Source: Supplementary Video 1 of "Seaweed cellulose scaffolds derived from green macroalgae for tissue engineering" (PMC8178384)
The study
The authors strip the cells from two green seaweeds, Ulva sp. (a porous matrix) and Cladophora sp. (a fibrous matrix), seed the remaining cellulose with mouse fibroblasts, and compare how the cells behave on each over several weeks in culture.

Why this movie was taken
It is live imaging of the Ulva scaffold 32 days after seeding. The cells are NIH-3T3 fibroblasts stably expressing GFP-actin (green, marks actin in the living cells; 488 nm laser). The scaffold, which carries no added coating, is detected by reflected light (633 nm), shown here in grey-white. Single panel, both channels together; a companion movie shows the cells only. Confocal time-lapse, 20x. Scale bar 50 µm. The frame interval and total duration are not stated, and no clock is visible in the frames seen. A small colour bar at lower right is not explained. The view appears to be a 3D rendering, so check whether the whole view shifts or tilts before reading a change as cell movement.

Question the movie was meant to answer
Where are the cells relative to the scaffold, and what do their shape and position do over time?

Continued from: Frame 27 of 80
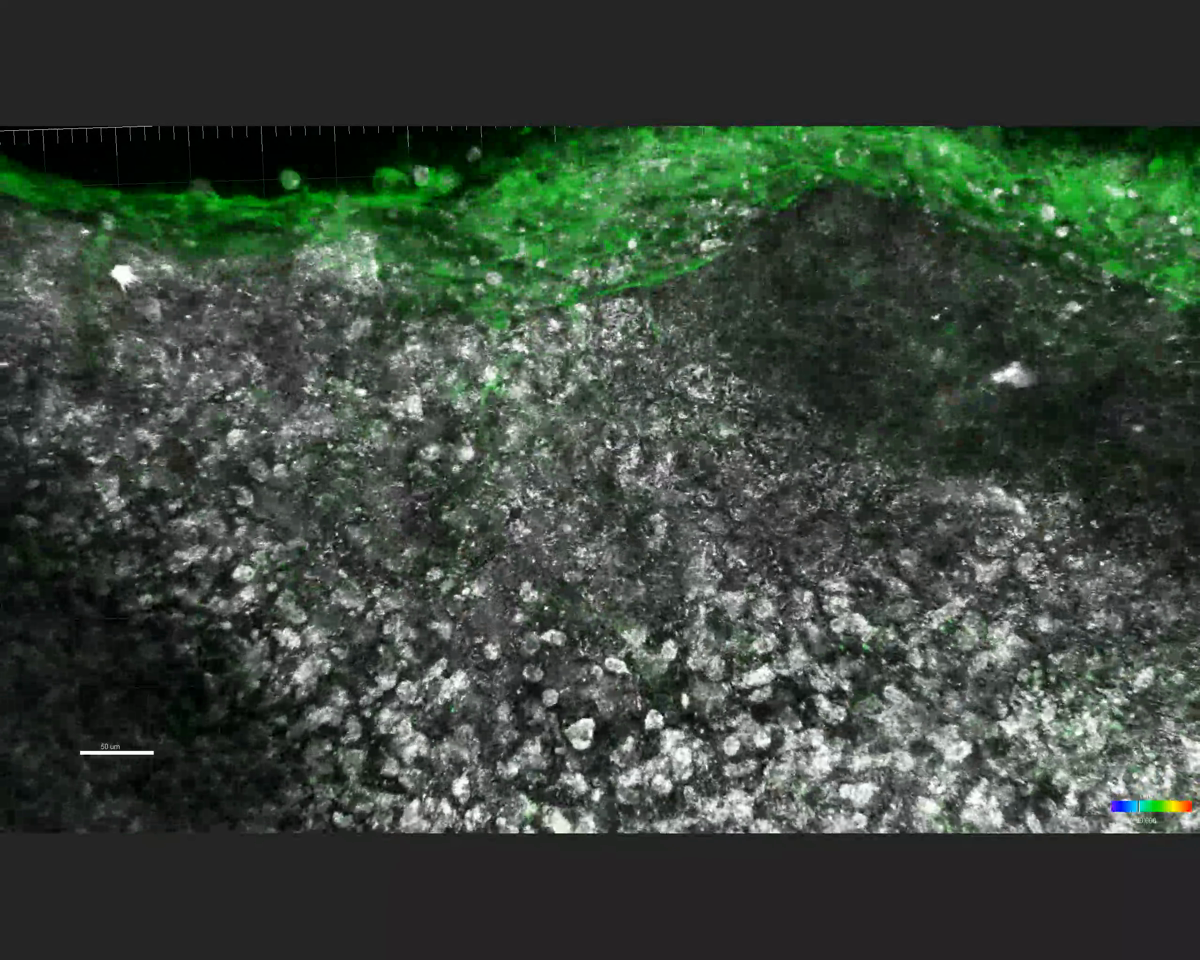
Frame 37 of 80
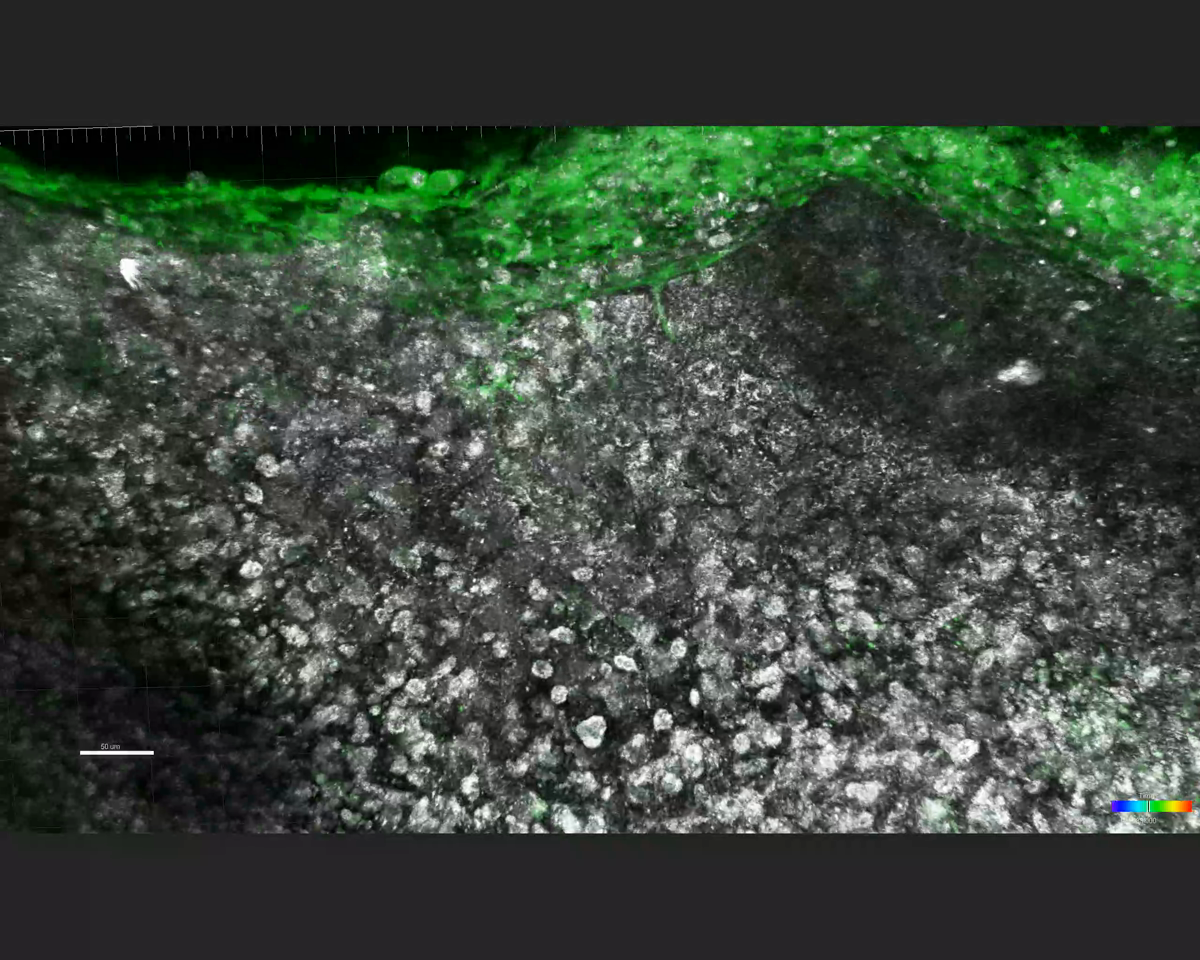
The fibroblasts mostly hold position and show more of their anchoring architecture. From the band's inner side, a thin actin-rich process, about 35–40 µm long, reaches over the scaffold. It was already there: the cells-only rendering shows it unchanged in length from before this interval, and its abrupt sharpening here, like the wall texture around it, coincides with a video-compression refresh. Such a process could probe the cellulose or grip it.

An interior actin patch resolves into a brighter, short-branched form among reflective bodies, consistent with a fibroblast attached at several points. It stays beside the same bodies while landmarks drift together by about 4–7 µm, so it is not clearly migrating.

On the outer margin, the lumpy cluster becomes two smooth, actin-bearing lobes. In the cells-only rendering they enclose dark rounded spaces that could be nuclei, so they are probably rounded cells bulging from the sheet; division is not shown. The small reflective loose body beside them settles into the cleft between the lobes. The long-followed round body lifts about 10 µm outward and dims over its last frames, then is gone. Detachment would fit its weak hold, but it could also have left the imaged volume.

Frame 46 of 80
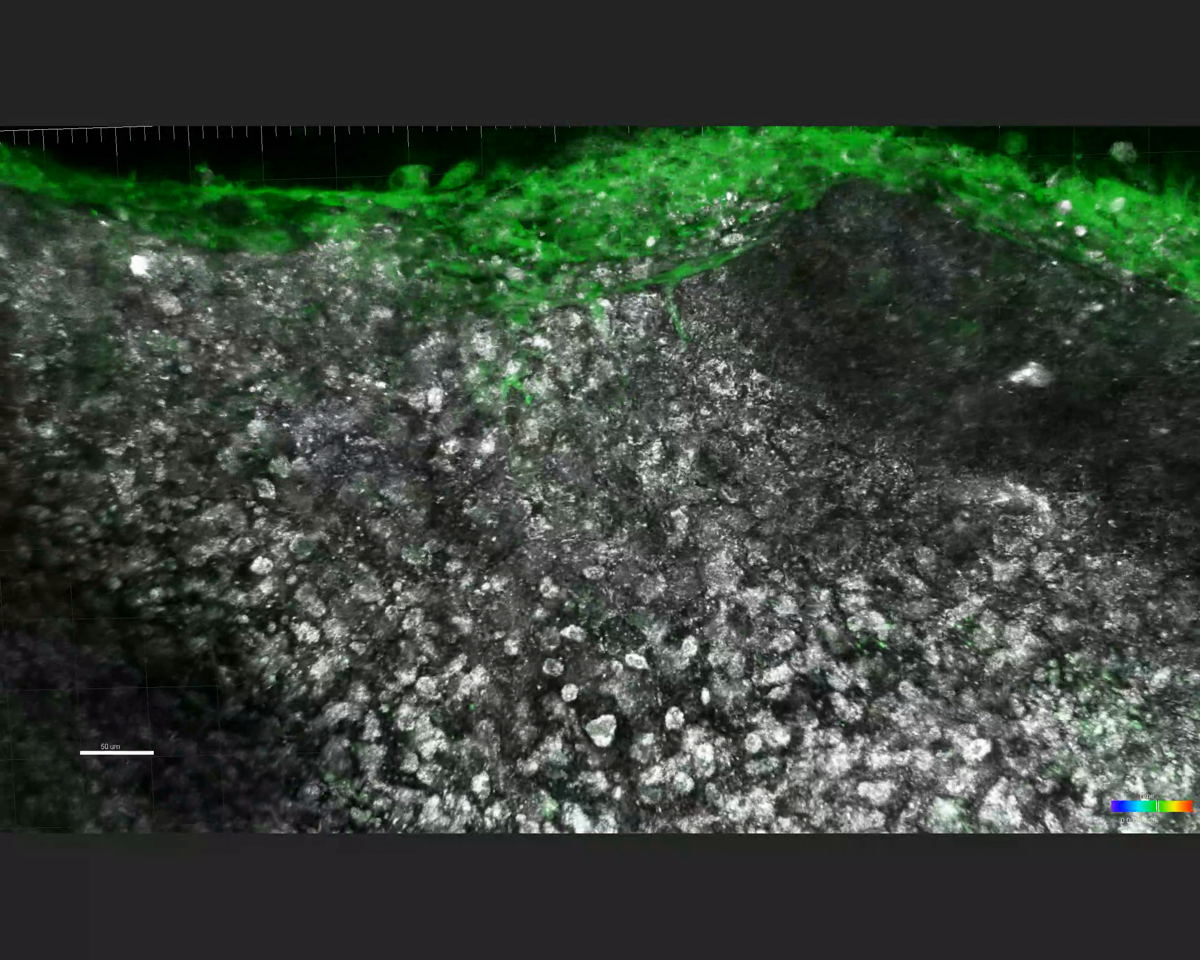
The fibroblasts stay anchored while the scaffold drifts again: interior wall landmarks move together by about 8 µm, and the base of the thin actin-rich process and the two smooth marginal lobes shift by a similar amount. The process gains at most a few micrometres at its tip, so it is mainly a stable attachment here. The lobes do come apart: a dark gap opens between them and one lobe elongates and angles outward. Two rounded cells moving apart would look like this, and so would daughters after a division, but no division is seen.

The main change is in the thick band, where diffuse GFP-actin withdraws from the outer side by roughly 10–24 µm while the inner boundary mostly holds. A small actin-bearing body and a larger reflective rounded body now stand outside it, probably loose cells or debris exposed as the surrounding signal withdrew; detachment is not shown. The curved reflective rim sharpens too, as it did when this side receded before, so flexing or changing depth is again likeliest. Actomyosin contraction could add compaction.

The branched interior patch becomes sharper and star-like among its reflective neighbours. The cells-only rendering shows it as a branched cell or cell group in the same place, with one long and several shorter processes, consistent with attached fibroblasts.

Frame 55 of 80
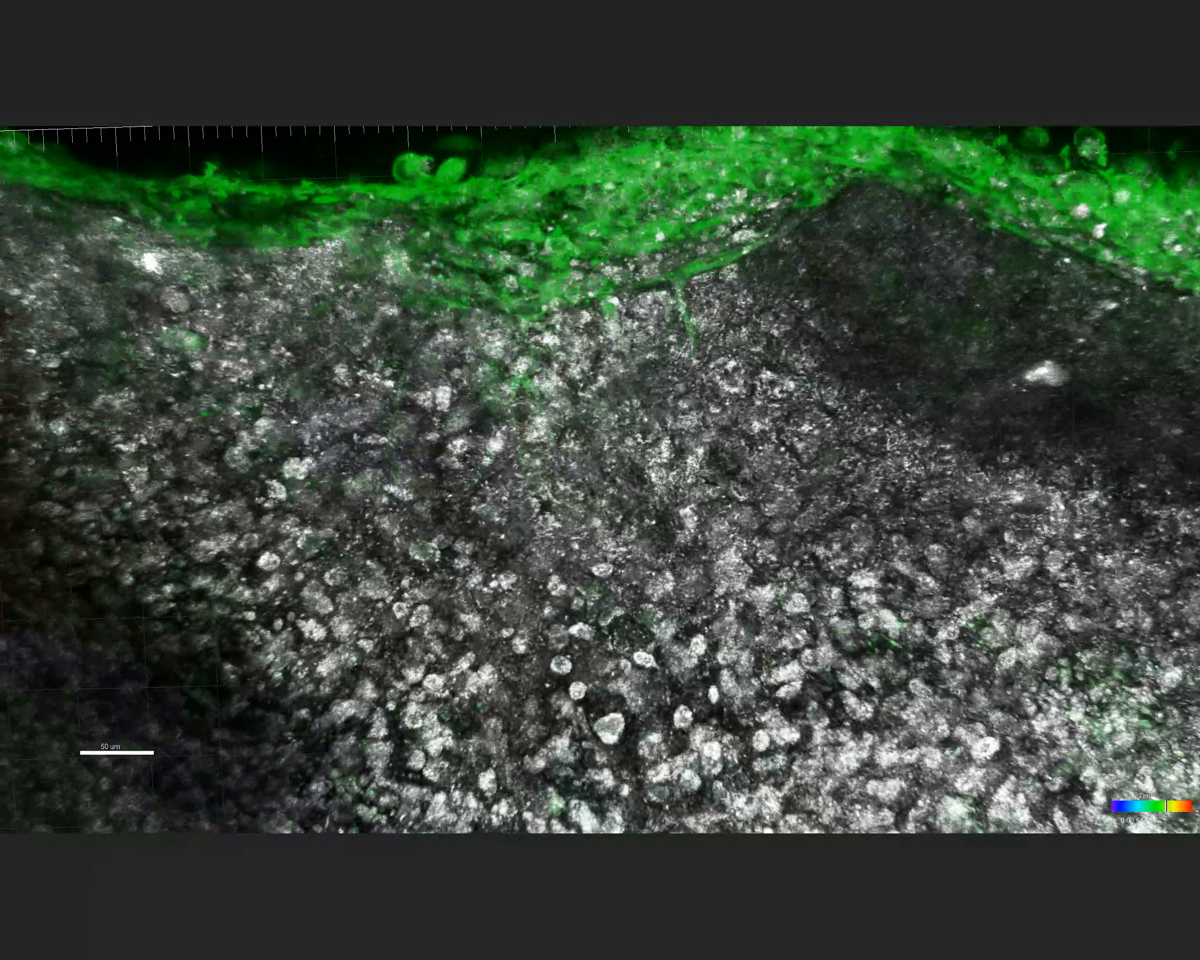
The attached fibroblasts keep their grip while the scaffold drifts, with interior wall landmarks moving together by about 6–9 µm, and some now extend processes over the cellulose. The thin actin-rich process lengthens by roughly 8–10 µm past its earlier tip, and a second, finer process appears beside it. The star-like interior patch loses its clear arms in the reflected-light view, but the cells-only rendering shows no overall retraction: the cells stay in place and several of their processes reach farther inward. Actin polymerisation at process tips normally drives such growth; since nearby wall texture changes little, outgrowth is likelier than refocusing alone.

Nearer the margin, an interior fibroblast beside the thinner band brightens and gains a distinct outline, with long thin processes around it, so cells hidden earlier are also coming back into view. GFP-actin strengthens through the thick mass and along the thinner margin, where layered, aligned strands merge into a more continuous sheet; depth change and actin assembly cannot be separated there.

The two marginal lobes behave independently. One becomes rounder, with an actin-bearing rim curling around the reflective body beside it, while its partner shortens and lags behind the drifting wall. They are probably weakly attached cells changing shape; blebbing or dying is possible, and division is still not shown. Farther along, rounded bodies outside the band become actin-outlined, suggesting that some are cells rather than debris.

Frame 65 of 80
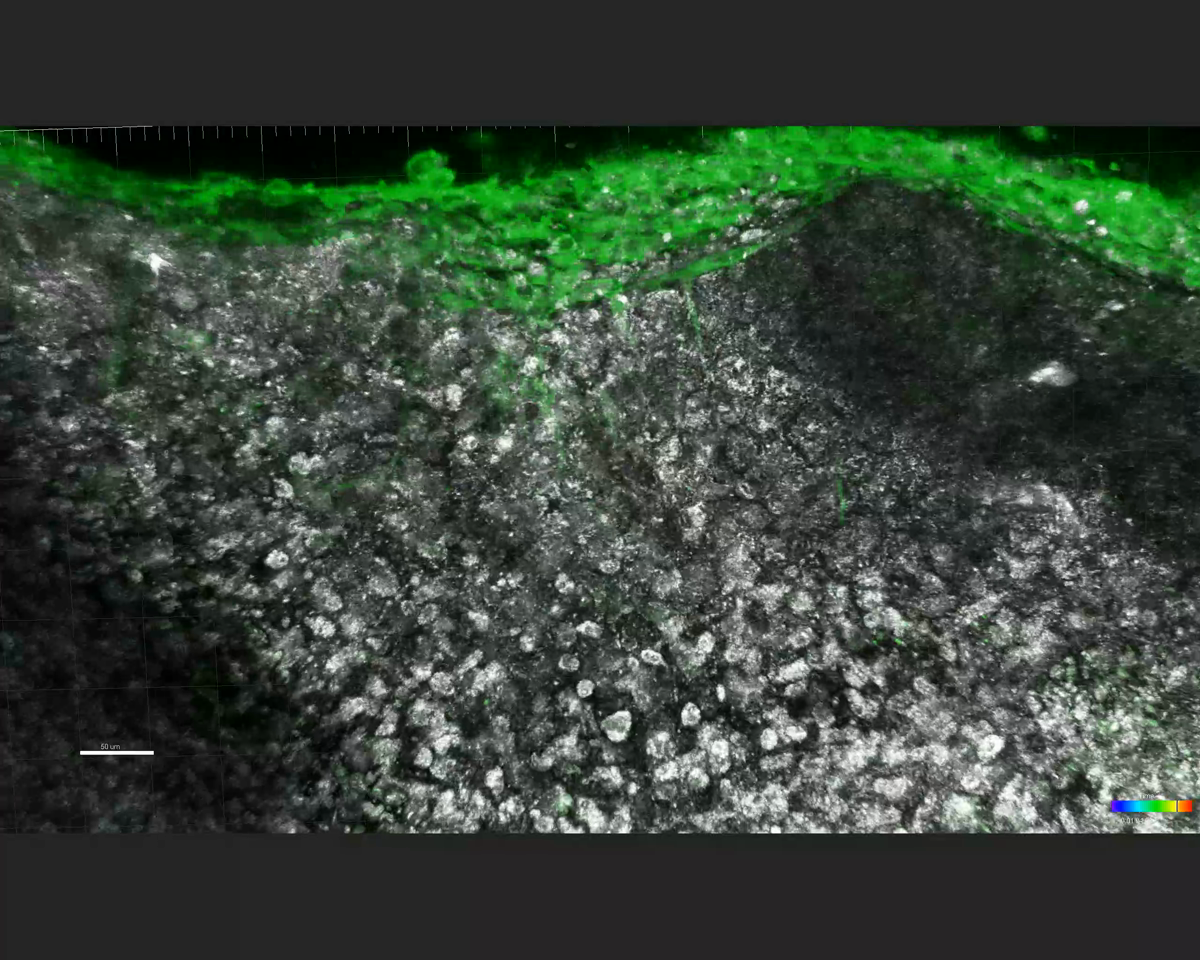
The fibroblasts remain anchored in their marginal multilayer while the scaffold drifts by about 4–7 µm, and thin actin-rich processes now lengthen over the interior. The clearest begins as a small, shape-changing spot well inside the margin midway through the interval, then becomes a straight strand about 35 µm long whose tip advances inward almost frame by frame. Wall texture around it stays nearly the same meanwhile, so this is probably real outgrowth of a fibroblast process, although an oblique process entering the imaged volume could mimic part of it. Branched cells beneath the thick band also send strands farther inward.

The long process from the band thins and dims in the reflected-light view, partly at a compression refresh, but the cells-only rendering shows its tip reaching about 15 µm farther inward. It is therefore extending while its base stays attached.

The paired marginal lobes become one compact lump: the rim-bearing lobe persists while its partner moves against it and shrinks step by step into the edge. Retraction, respreading or bleb collapse could explain this, as could tilting; two separating daughter cells now look less likely. Rounded bodies outside the thick band disappear late, but detachment is not shown.

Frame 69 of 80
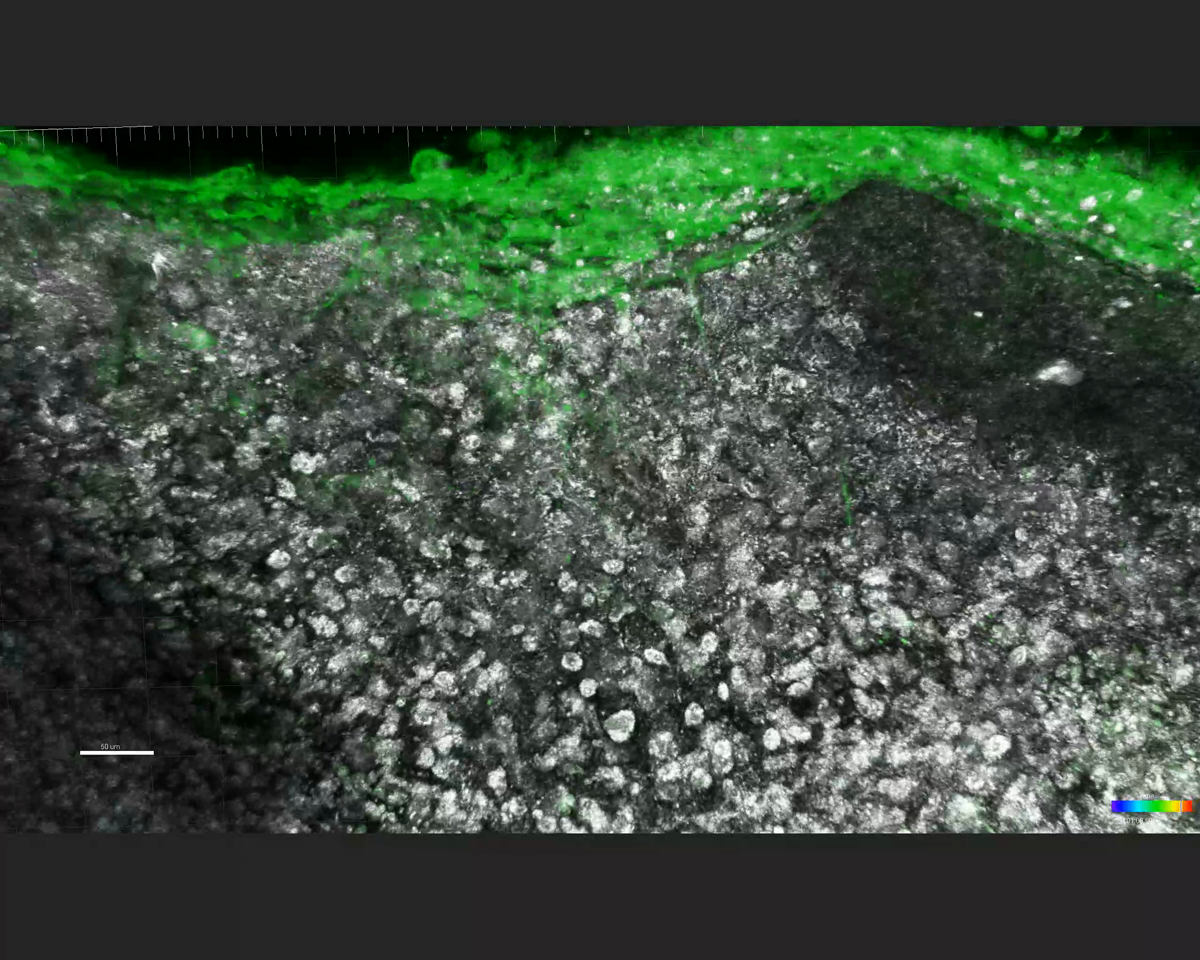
The fibroblasts stay attached while the soft sheet probably flexes back to another depth. GFP-actin along the thick band extends outward by about 5–20 µm, mostly in the first two steps of the interval, and more rounded reflective bodies appear within it. At about the same time the curved reflective rim fades and wall texture fills in along the edge of the weakly reflective zone. As before, this pairing of cell and wall changes argues against rapid outgrowth of the band.

The slender interior process keeps lengthening inward, by roughly 25 µm at its tip, while its upper part stays beside the same wall landmarks. Part of this comes with the early depth step, but it continues the steady advance seen before, so a fibroblast process is probably still extending along the cellulose. The longer process near the band brightens again in place and keeps its greater length, so its earlier dimming was not retraction.

The marginal lump opens into a hook-shaped actin rim around a dark centre. It could be a curled cell edge, a large bleb or a different slice through a rounded cell. Another small bulge appears beside it, but neither division nor detachment is shown.

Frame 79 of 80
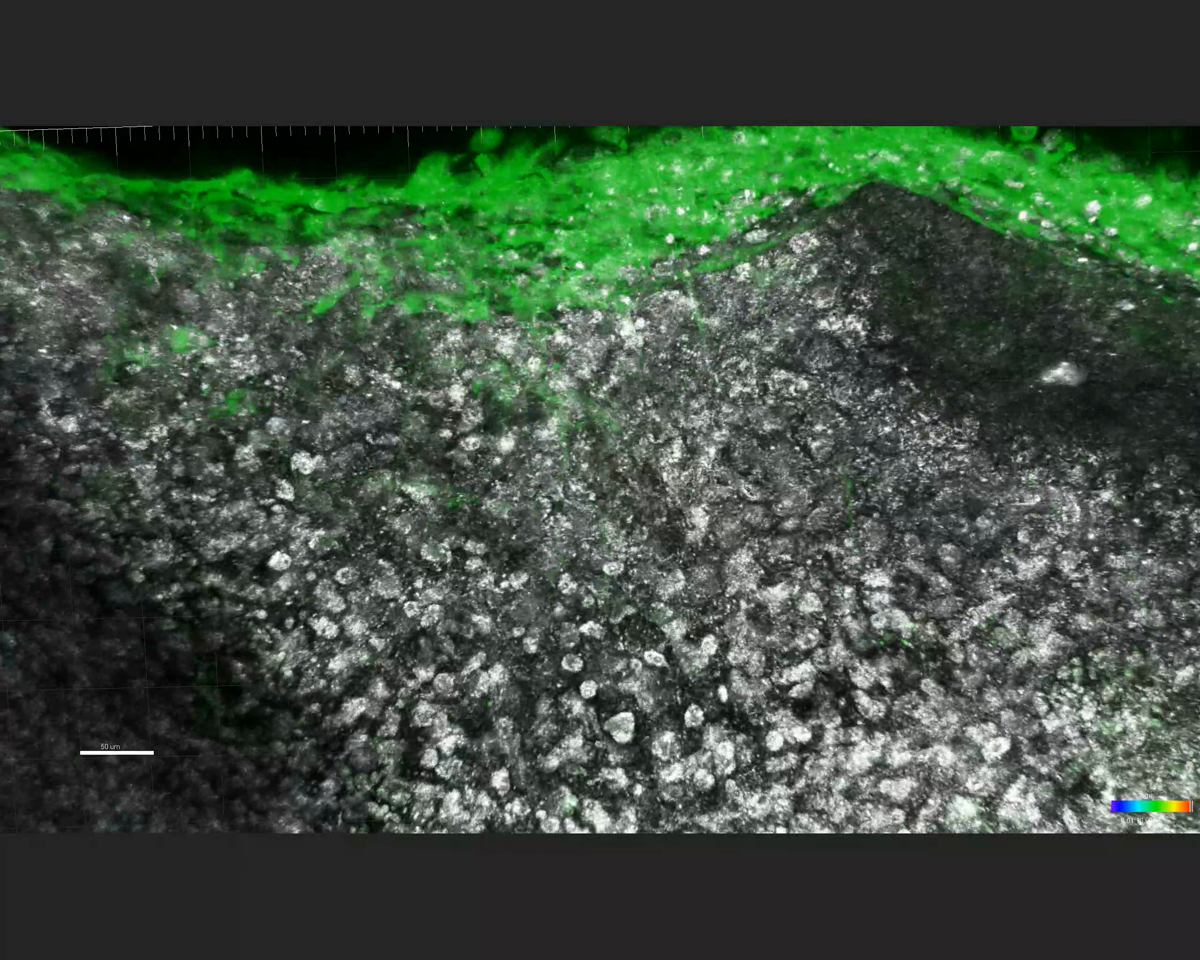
One interior fibroblast crawls over the scaffold while most others stay anchored in the marginal multilayer. With wall landmarks moving only about 1–2 µm, this spindle-shaped cell, well inside the thinner margin, first extends a long leading process; its body then follows by roughly 50 µm, nearly parallel to the margin, and its rear draws in. In fibroblasts, protrusion at the front and retraction at the rear drive such migration (PMC9755580). The cell is a faint, patchy signal among reflective bodies here but unmistakable in the cells-only rendering, where its leading process meets a strand hanging from the branched cells beneath the band. A changing slice would hardly carry a whole cell past fixed wall features.

The slender interior process dims but persists and lengthens slightly, and the long process from the band ends in a tip that changes shape without retracting. GFP-actin fills in along the thinner margin and inner band, an elongated actin-rich cell thickens at the inner border, and a new branched process appears there late; actin remodelling and a small depth change may both contribute.

The hook-shaped rim at the margin fills and blurs into a broader bulge, while its small neighbour becomes rounder. A cell edge folding back or a bleb refilling would fit, as would a different optical slice. Beyond the thick band, a rounded actin-bearing body becomes clearer without visible detachment. No division is seen.

